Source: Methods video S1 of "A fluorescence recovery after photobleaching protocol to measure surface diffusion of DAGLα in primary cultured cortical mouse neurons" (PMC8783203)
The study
The authors describe how to build a fluorescently tagged DAGLα (diacylglycerol lipase α), test it in HEK293T cells, and then use laser photobleaching and time-lapse confocal imaging to measure its mobility in dendrites of cultured mouse cortical neurons.

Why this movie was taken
It is part of the test of the new construct in HEK293T cells, about two days after transfection. Green is SEP-DAGLα: superecliptic pHluorin, a pH-sensitive GFP that is bright at neutral pH, inserted in the first extracellular loop of DAGLα. An area of the membrane was bleached for 5 s with a 488 nm laser (820 µW) before the recording. The view is a tilted 3D rendering, in a wireframe box, of 11 confocal planes 0.4 µm apart (4 µm deep, only part of the cell's thickness), 60x oil objective, 37°C. The paper states one stack every 20 s for 20 min, played at 3 frames per second. No clock or scale bar is visible in the frames checked; some file frames are duplicates.

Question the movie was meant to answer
How does the SEP-DAGLα signal in the bleached area and elsewhere in the cell behave over time after bleaching?

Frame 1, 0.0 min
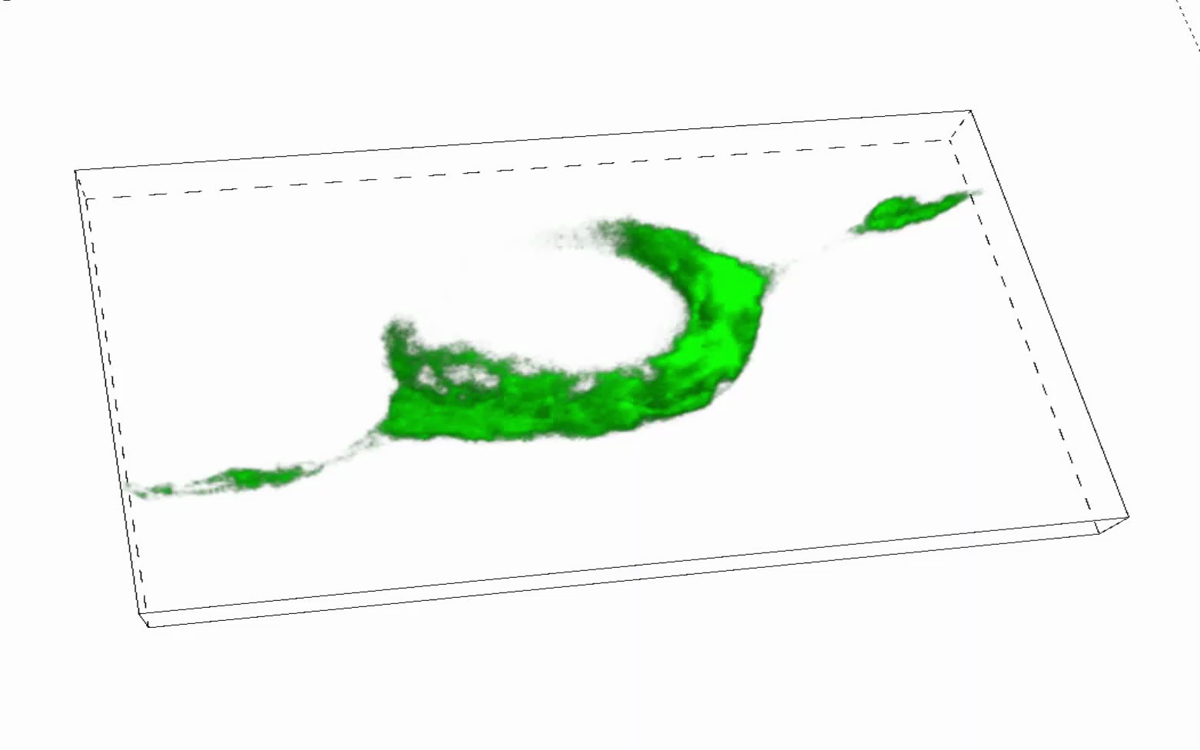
This is a HEK293T cell made to express DAGLα, an enzyme that spans the membrane four times and, on its cytosolic side, cleaves diacylglycerol to make the endocannabinoid 2-AG. The SEP tag on its first extracellular loop faces the neutral medium when the enzyme is at the surface, so it shines there. In acidic endosomes or secretory vesicles the tag faces the lumen and is quenched, although enzyme in the near-neutral ER could still glow.

Bleaching destroys fluorophores but should leave the enzyme in place. Any returning signal must therefore come mainly from unbleached molecules, diffusing in along the plasma membrane or through the ER, or delivered by exocytosis. Diffusion should fill the gap from its edges inward, while delivery could brighten it anywhere.

At the start, SEP-DAGLα forms a curved wall around a smooth dark oval, probably the nucleus. The wall is broader than the height of the imaged slab, so it is not one upright sheet of membrane. It is probably surface membrane sloping through the planes, perhaps with some ER beneath. It is open along one side, where signal fades out at both ends; this is probably the bleached stretch, though no pre-bleach frame confirms it. The soft ends could reflect partial bleaching or early mixing. Enzyme is densest at the corner facing one of two thin processes, whose swellings are also labelled. A very faint, broken thread runs from that corner toward its process, so the process may belong to this cell, although a contacting neighbour is possible.

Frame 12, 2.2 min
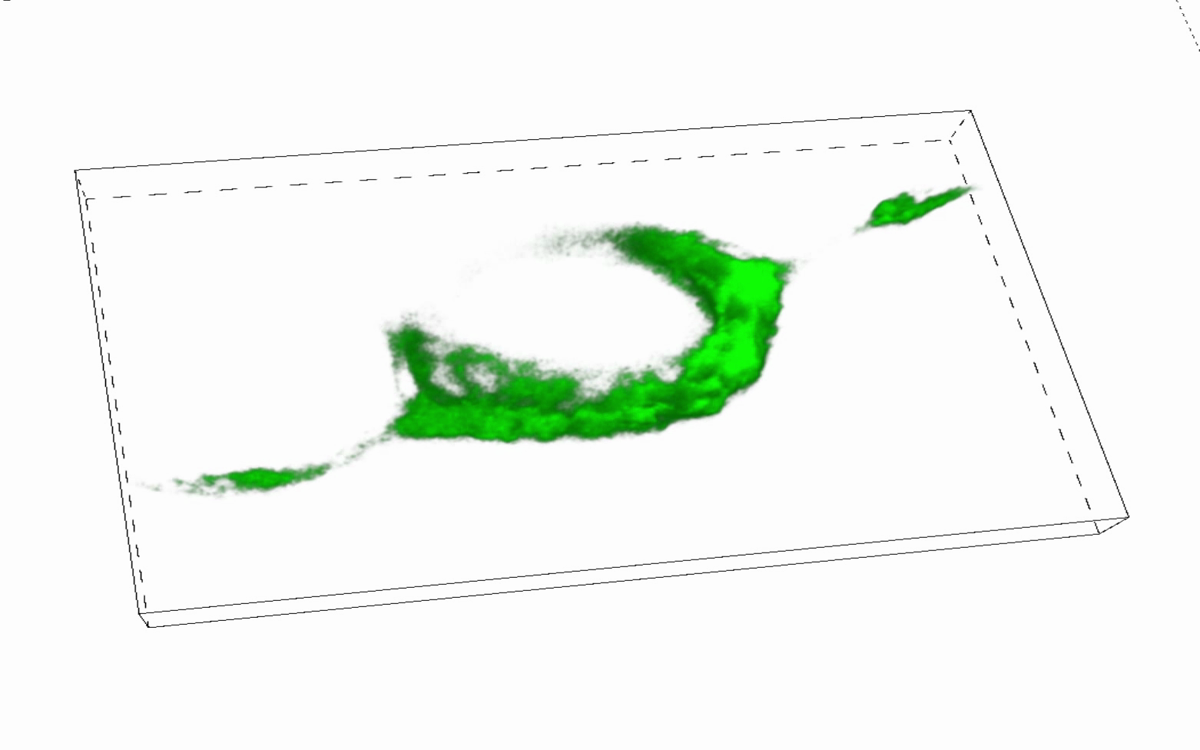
Unbleached SEP-DAGLα is probably starting to spread into the bleached area, but only slightly. From the end of the wall nearest the enzyme-rich corner, a faint haze reaches further along the cell's outline, and the weak signal in the gap roughly triples by 2.2 min. Nearly all of it lies beside that end; the opposite end advances little, and most of the gap stays dark. Signal growing from an existing edge, with no separate bright patch inside the gap, fits lateral diffusion better than local exocytosis. Still, the haze is very faint, and the rendering may hide dim recovery.

The whole cell body, including its corner and inner margin, shifts by about 4% of its length toward the process facing the corner, while that process's swelling moves only about a quarter as far. Stage drift alone therefore does not explain it, and the cell is probably pulling itself along or being pulled. The wall's inner face becomes patchier and its openings change outline, perhaps because actin is remodelling folds in the membrane. The corner stays densest throughout; folded membrane there, or enzyme held in place, could explain this.

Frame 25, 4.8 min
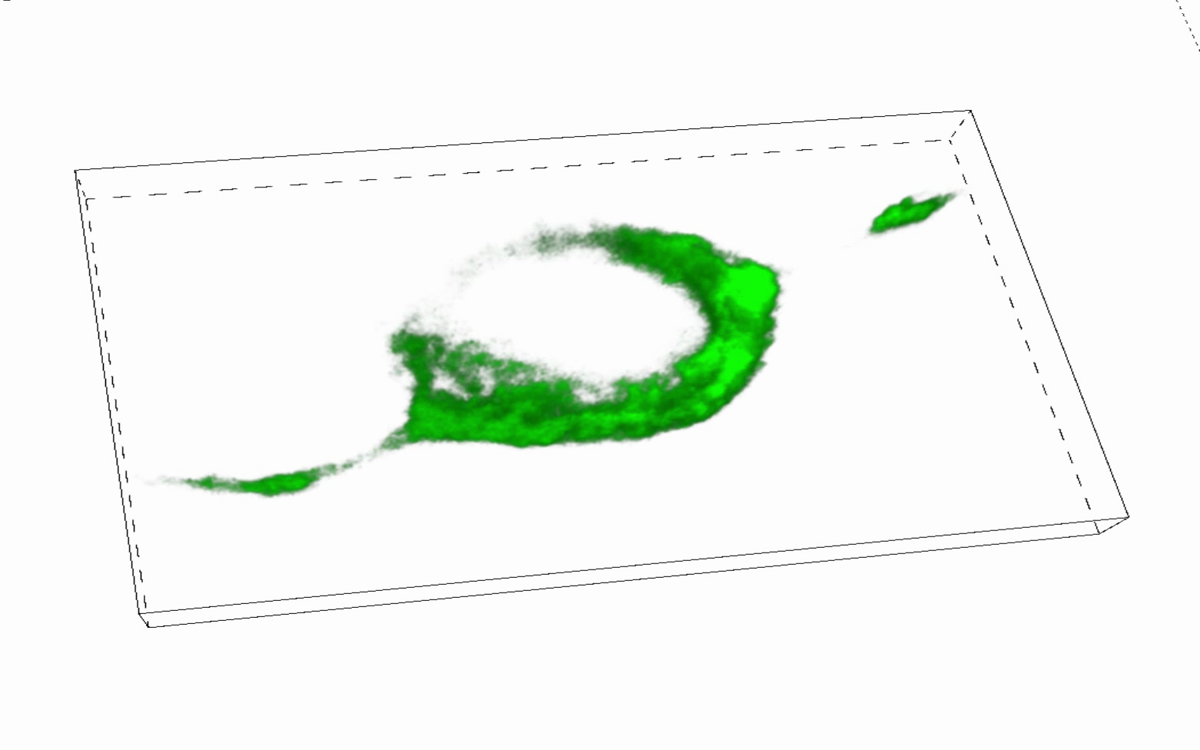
Unbleached SEP-DAGLα is probably continuing to spread into the bleached area, now more convincingly. On the side of the enzyme-rich corner, the haze beyond the wall's end thickens gradually, and by 4.8 min sparse signal traces much of the missing outline, more than twice as much as at 2.2 min. It stays strongest beside the unbleached wall and thins with distance, without a clearly separate bright spot in the gap. That gradient favours lateral diffusion as the main source, though small, scattered exocytic deliveries would be hard to see. The opposite end gains little, perhaps because it borders a sparser pool of enzyme. Recovery remains far from complete, and a display threshold could exaggerate how empty the gap looks.

The corner remains densest but has begun to dim: its brightest area shrinks by about a fifth and its total signal falls by roughly a tenth. Exchange of unbleached enzyme for bleached enzyme would dilute it in this way, although imaging bleaching or membrane leaving the planes would too. The corner's earlier outward shift has partly reversed and its outline is rounder, while the far end of the facing process draws back and the faint thread toward it disappears by 4.8 min. Cortical tension may be shaping both.

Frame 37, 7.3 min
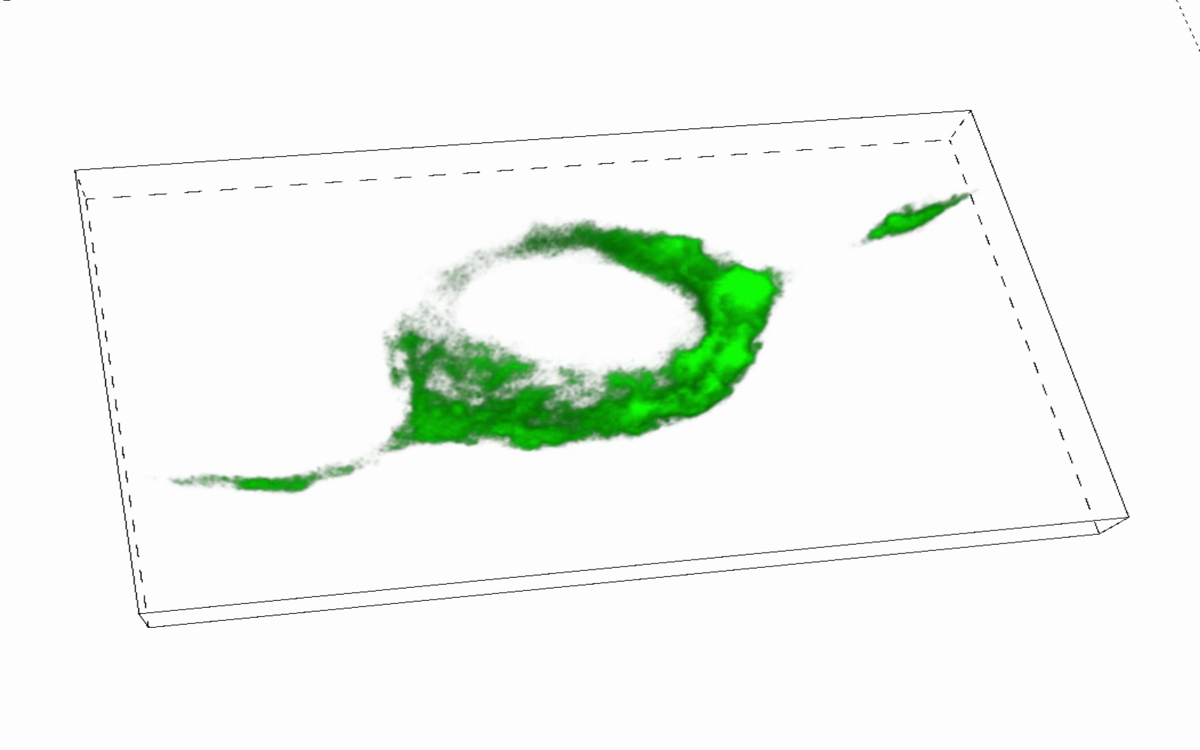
Unbleached SEP-DAGLα is still entering the bleached area, where signal about doubles, and the two ends of the gap are now nearly joined. The stretch nearest the enzyme-rich corner thickens most, and by 7.3 min the opposite end also has a thin haze reaching toward it. Filling from both sides over minutes is what slow lateral diffusion of a membrane protein would produce. However, from about 6 min a faint, separate patch stands out in the far half of the gap, ahead of the filling, so the gradient is not smooth. It grows gradually along with the band, which suits a fold or a less bleached spot better than one sudden exocytic event, though repeated small deliveries remain possible. Recovery remains partial.

Meanwhile, the unbleached wall beside that opposite end breaks into a lacier mesh, yet loses only a little signal overall, so enzyme or membrane there is mostly rearranging. The dense wall and corner dim further, the corner's brightest area by another quarter. Exchange with bleached enzyme would do this, but internalisation into acidic vesicles, imaging bleaching or membrane moving out of the planes could contribute. The corner draws out to a point again, suggesting continued back-and-forth remodelling, and stays the densest site.

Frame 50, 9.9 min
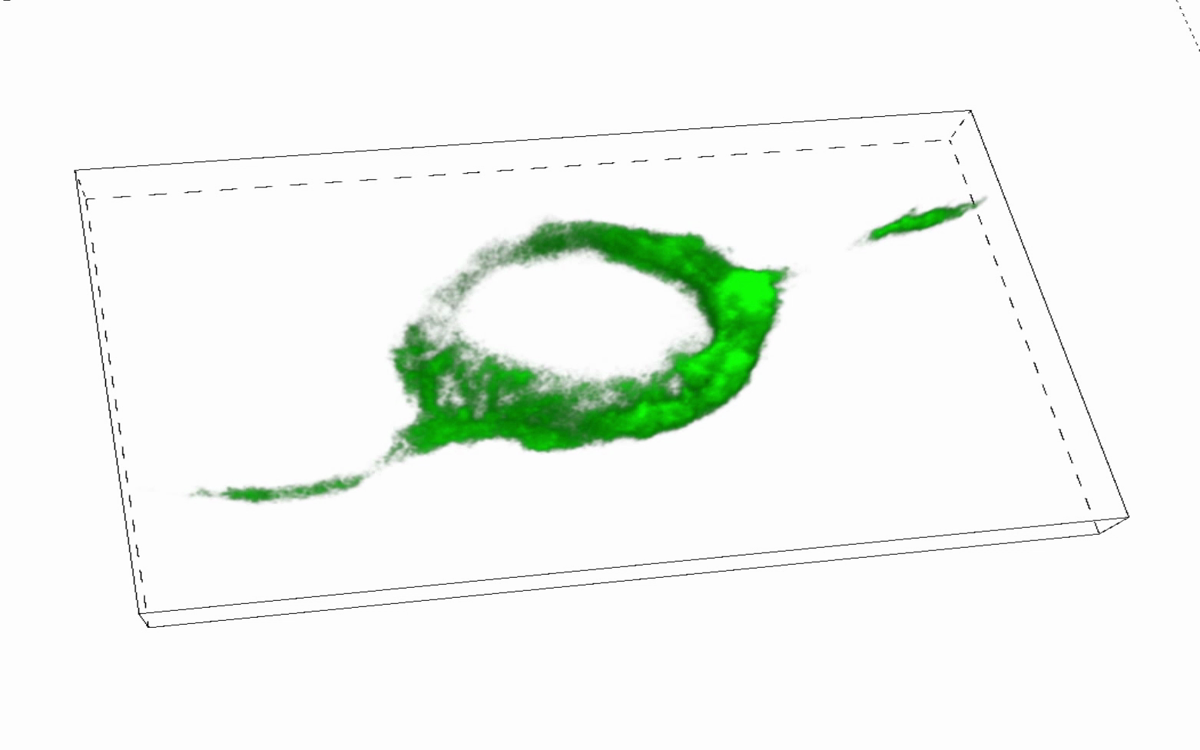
Unbleached SEP-DAGLα has probably kept diffusing into the bleached area, and by 9.9 min it forms a thin, nearly continuous band across the gap, with about half as much signal again as at 7.3 min. On the side of the enzyme-rich corner, the denser part of this band gradually extends further in. The patch in the far half stands out less because signal has grown around it, but it can still be made out. It has not spread or flashed as a single delivery would, so a fold or a less bleached spot remains the simpler reading there. Some ten minutes on, the band is still much sparser than the unbleached wall. Recovery on this scale suggests slow movement over a long bleached stretch, perhaps with some enzyme immobile, though a display threshold may exaggerate the difference.

Beside the opposite end, the wall stays patchy and shifts between streaks and openings, consistent with continuing remodelling of membrane folds. The process on that side loses about a quarter of its signal, and its distinct swelling gives way to a thinner, more even label; its membrane may have flattened or partly left the imaged planes. The corner remains densest though its brightest area still shrinks, so mixing around the cell is under way but incomplete.

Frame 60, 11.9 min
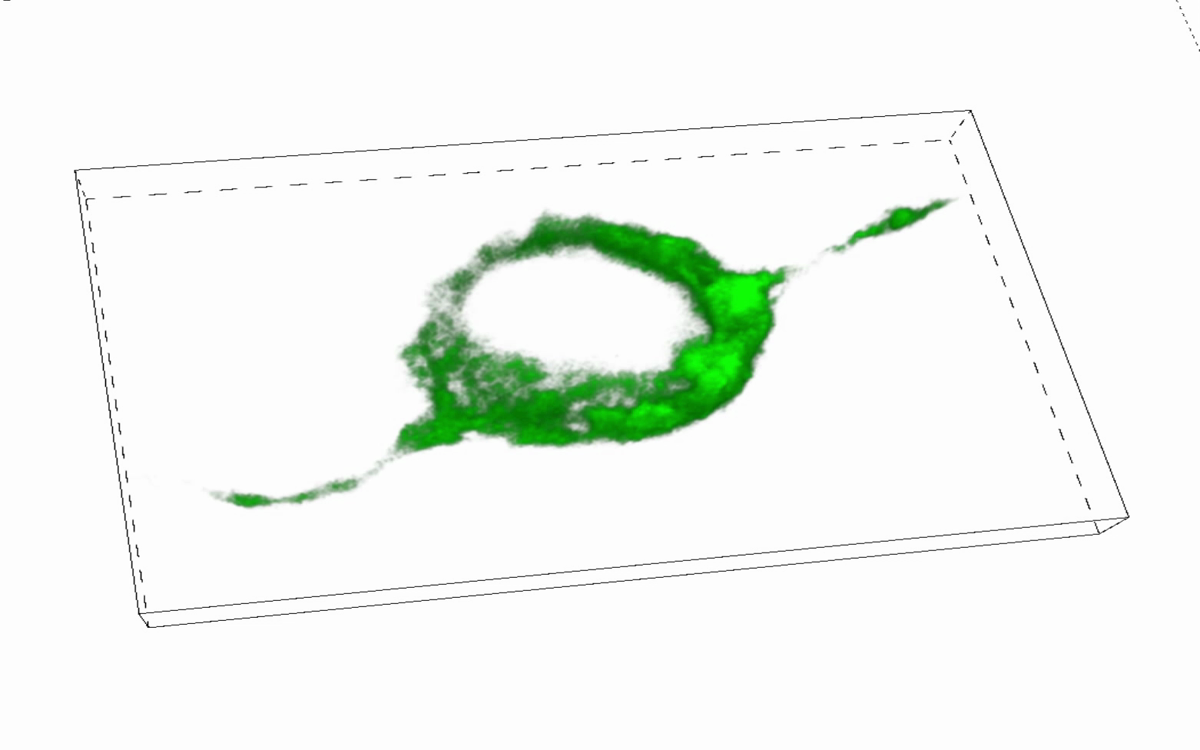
Unbleached SEP-DAGLα probably continues to diffuse through the bleached area, whose signal rises by about a quarter. The band thickens a little on the enzyme-rich side, and by 11.9 min most of the gain is further in: the sparse stretch near the opposite end fills by more than half. This is what diffusion should do once the near side is well supplied. The denser patch in the far half persists without flaring, so scattered exocytosis could add to the recovery but nothing here requires it. The band remains sparser than most of the unbleached wall, so recovery is incomplete.

The thread between the enzyme-rich corner and its facing process, previously very faint and intermittent, strengthens into a broken but nearly complete line, while the process's swelling shifts toward the cell. This makes it more likely that the process belongs to this cell, though a contacting neighbour is still possible. Membrane sliding along the process, or a thin neck moving into the imaged planes, could produce the change. The corner dims further. Below it, a dense patch broadens toward the interior while openings elsewhere in the wall change shape; membrane folding could concentrate enzyme there, but near-neutral internal compartments could also contribute.

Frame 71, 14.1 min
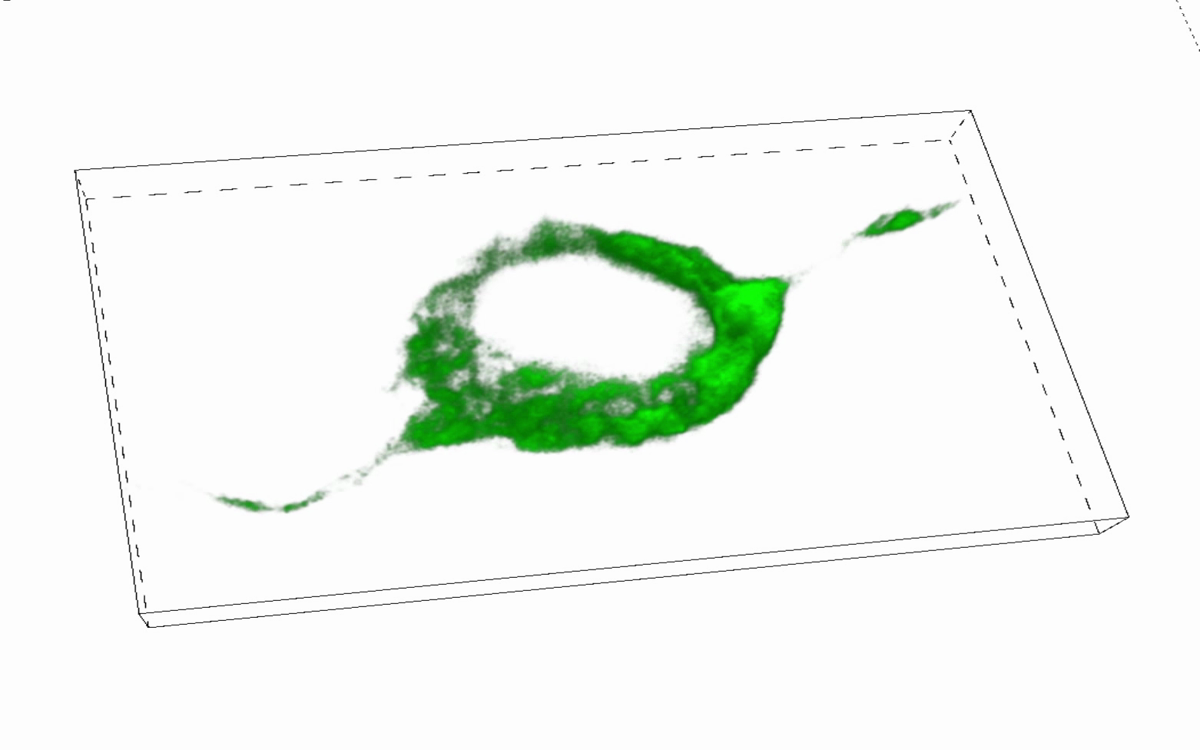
SEP-DAGLα's net return to the bleached area has nearly stalled, but its distribution still changes. The enzyme-rich side of the band thins by about 15%, while the stretch near the opposite end gains by more than half, so total signal in the gap rises only slightly. By 14.1 min a clear step separates the thinned band from the dense wall. An immobile fraction would limit recovery but would not make recovered signal fall, so the step more probably comes from membrane refolding or shifting through the planes, perhaps with some enzyme spreading onward.

The wall at the opposite end gathers from a diffuse mesh into a denser clump, while haze along its inner face thins. That nearby loss suggests refolding, but it does not account for all of the gain: signal in the wider wall beside it also rises by about 5%. Membrane moving into the planes probably contributes, and local delivery remains possible. Part of the filling near this end may therefore be the clump spreading into the gap, not recovery by diffusion.

Below the corner, the dense patch narrows and merges with it as the corner sharpens outward, favouring remodelling over a fixed internal compartment. The thread to the facing process fades and the other process loses about half its signal; membrane may be leaving the imaged planes there, so the apparent connection remains uncertain.

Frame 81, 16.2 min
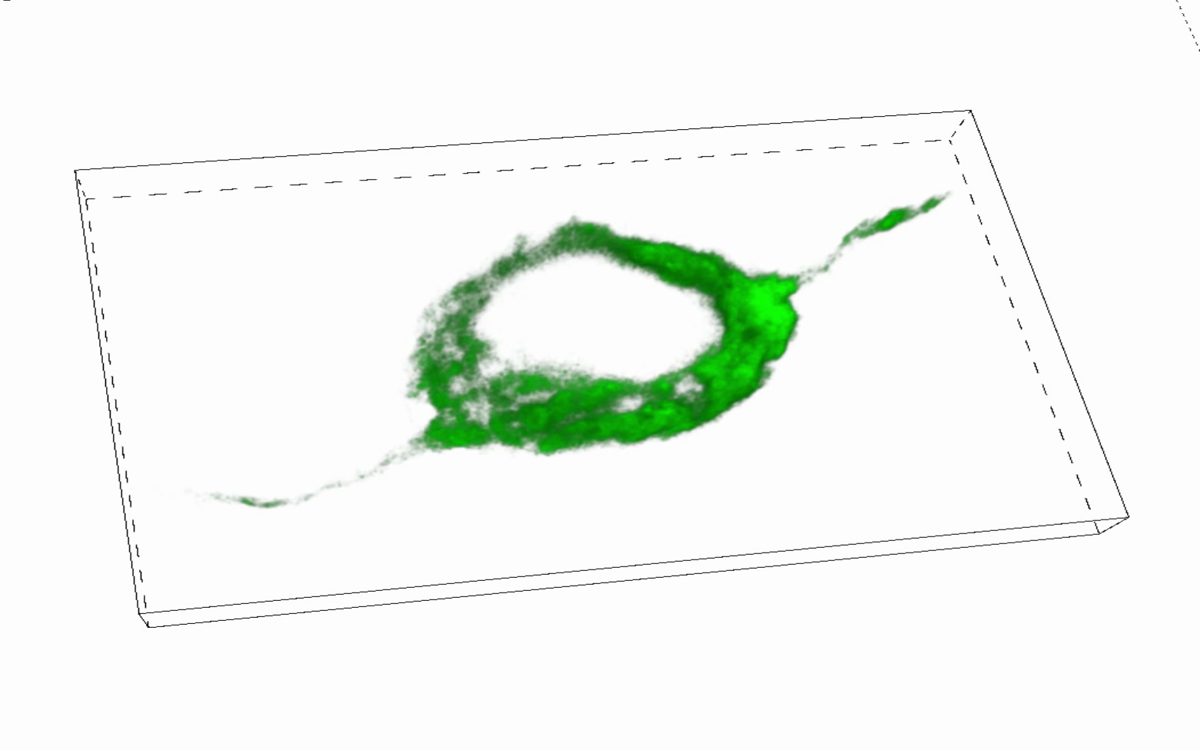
SEP-DAGLα shows no net recovery in the bleached area over this interval; its signal dips by about 7%. The labelled cell as a whole dips by about the same amount, so membrane shifting through the imaged planes, or imaging bleaching, could explain the pause without any stop in diffusion. The band stays continuous but much sparser than the wall on the enzyme-rich side, and the step between them persists. A fold, or enzyme that does not move, could sustain it. At the opposite end, the clump that had gathered by 14.1 min holds for about a minute, then loosens into a lacy mesh that grades into the band. Its reversal favours refolding, perhaps with some enzyme spreading onward or being internalised, over lasting delivery by exocytosis.

The cell body shifts toward the process facing the enzyme-rich corner, while that process's far end moves little, and if anything inward, so stage drift alone cannot explain it. The thread between them becomes continuous and the swelling stretches toward the cell, making a shared membrane more likely; contraction along the process could draw the body toward its anchored end. The other process fades to faint traces. The corner blunts and its edge roughens, but it remains the densest site.

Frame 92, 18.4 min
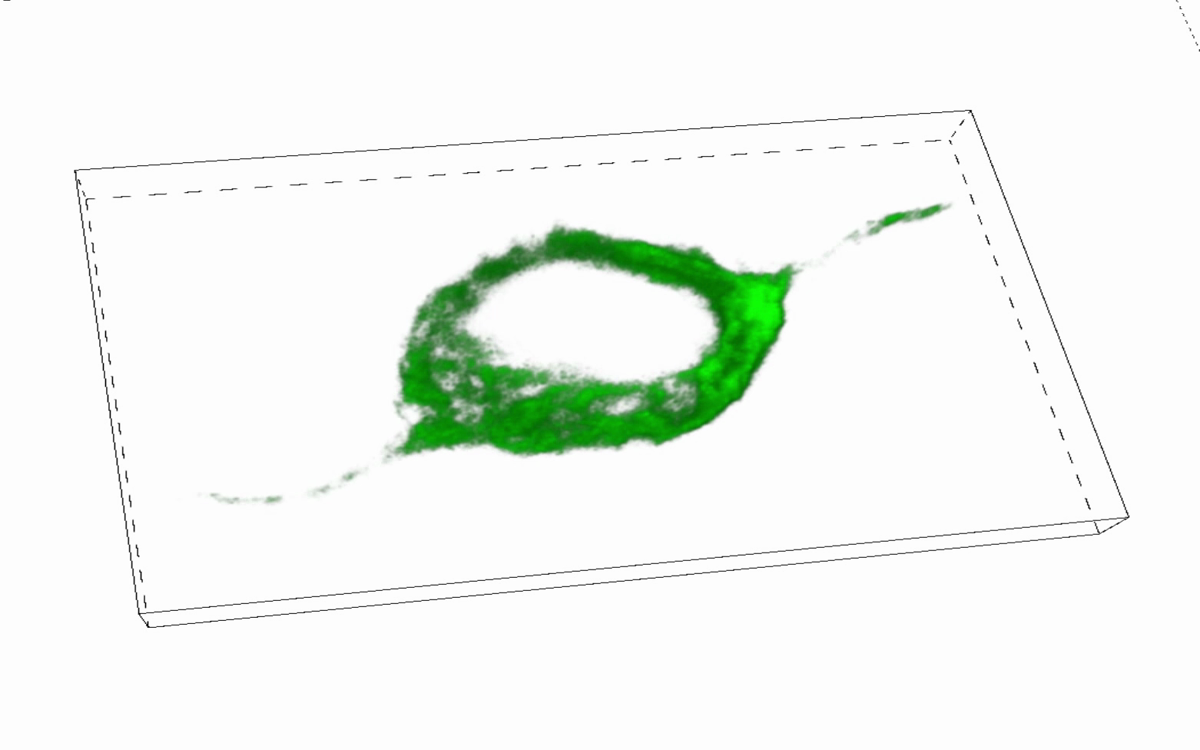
SEP-DAGLα signal in the bleached area rises again, by about 30%, so recovery had not reached a true plateau. The gain is largest in the middle of the gap and toward its opposite end, where signal grows by 40 to 50%, and modest on the enzyme-rich side. By 18.4 min the step against the dense wall has softened into a gradient, partly because the wall beside it has thinned. This weakens the case for an immobile fraction at that border; a relaxing fold or continued exchange could explain it. The sparse stretch near the opposite end stays wispy until about 17.6 min, then fills within a minute and gains a clearer outer edge. A change that quick along a broad stretch, after several minutes without gain, is probably partly membrane folding or moving into the planes. No isolated bright spot appears, so diffusion remains the likely slower source, and scattered exocytosis is not excluded.

The cell body now shifts back toward the process beside the opposite end. Its enzyme-rich corner narrows and the margin below straightens, perhaps under cortical tension, while the thread to the facing process fades again. The corner remains densest, so enzyme is still unevenly distributed.

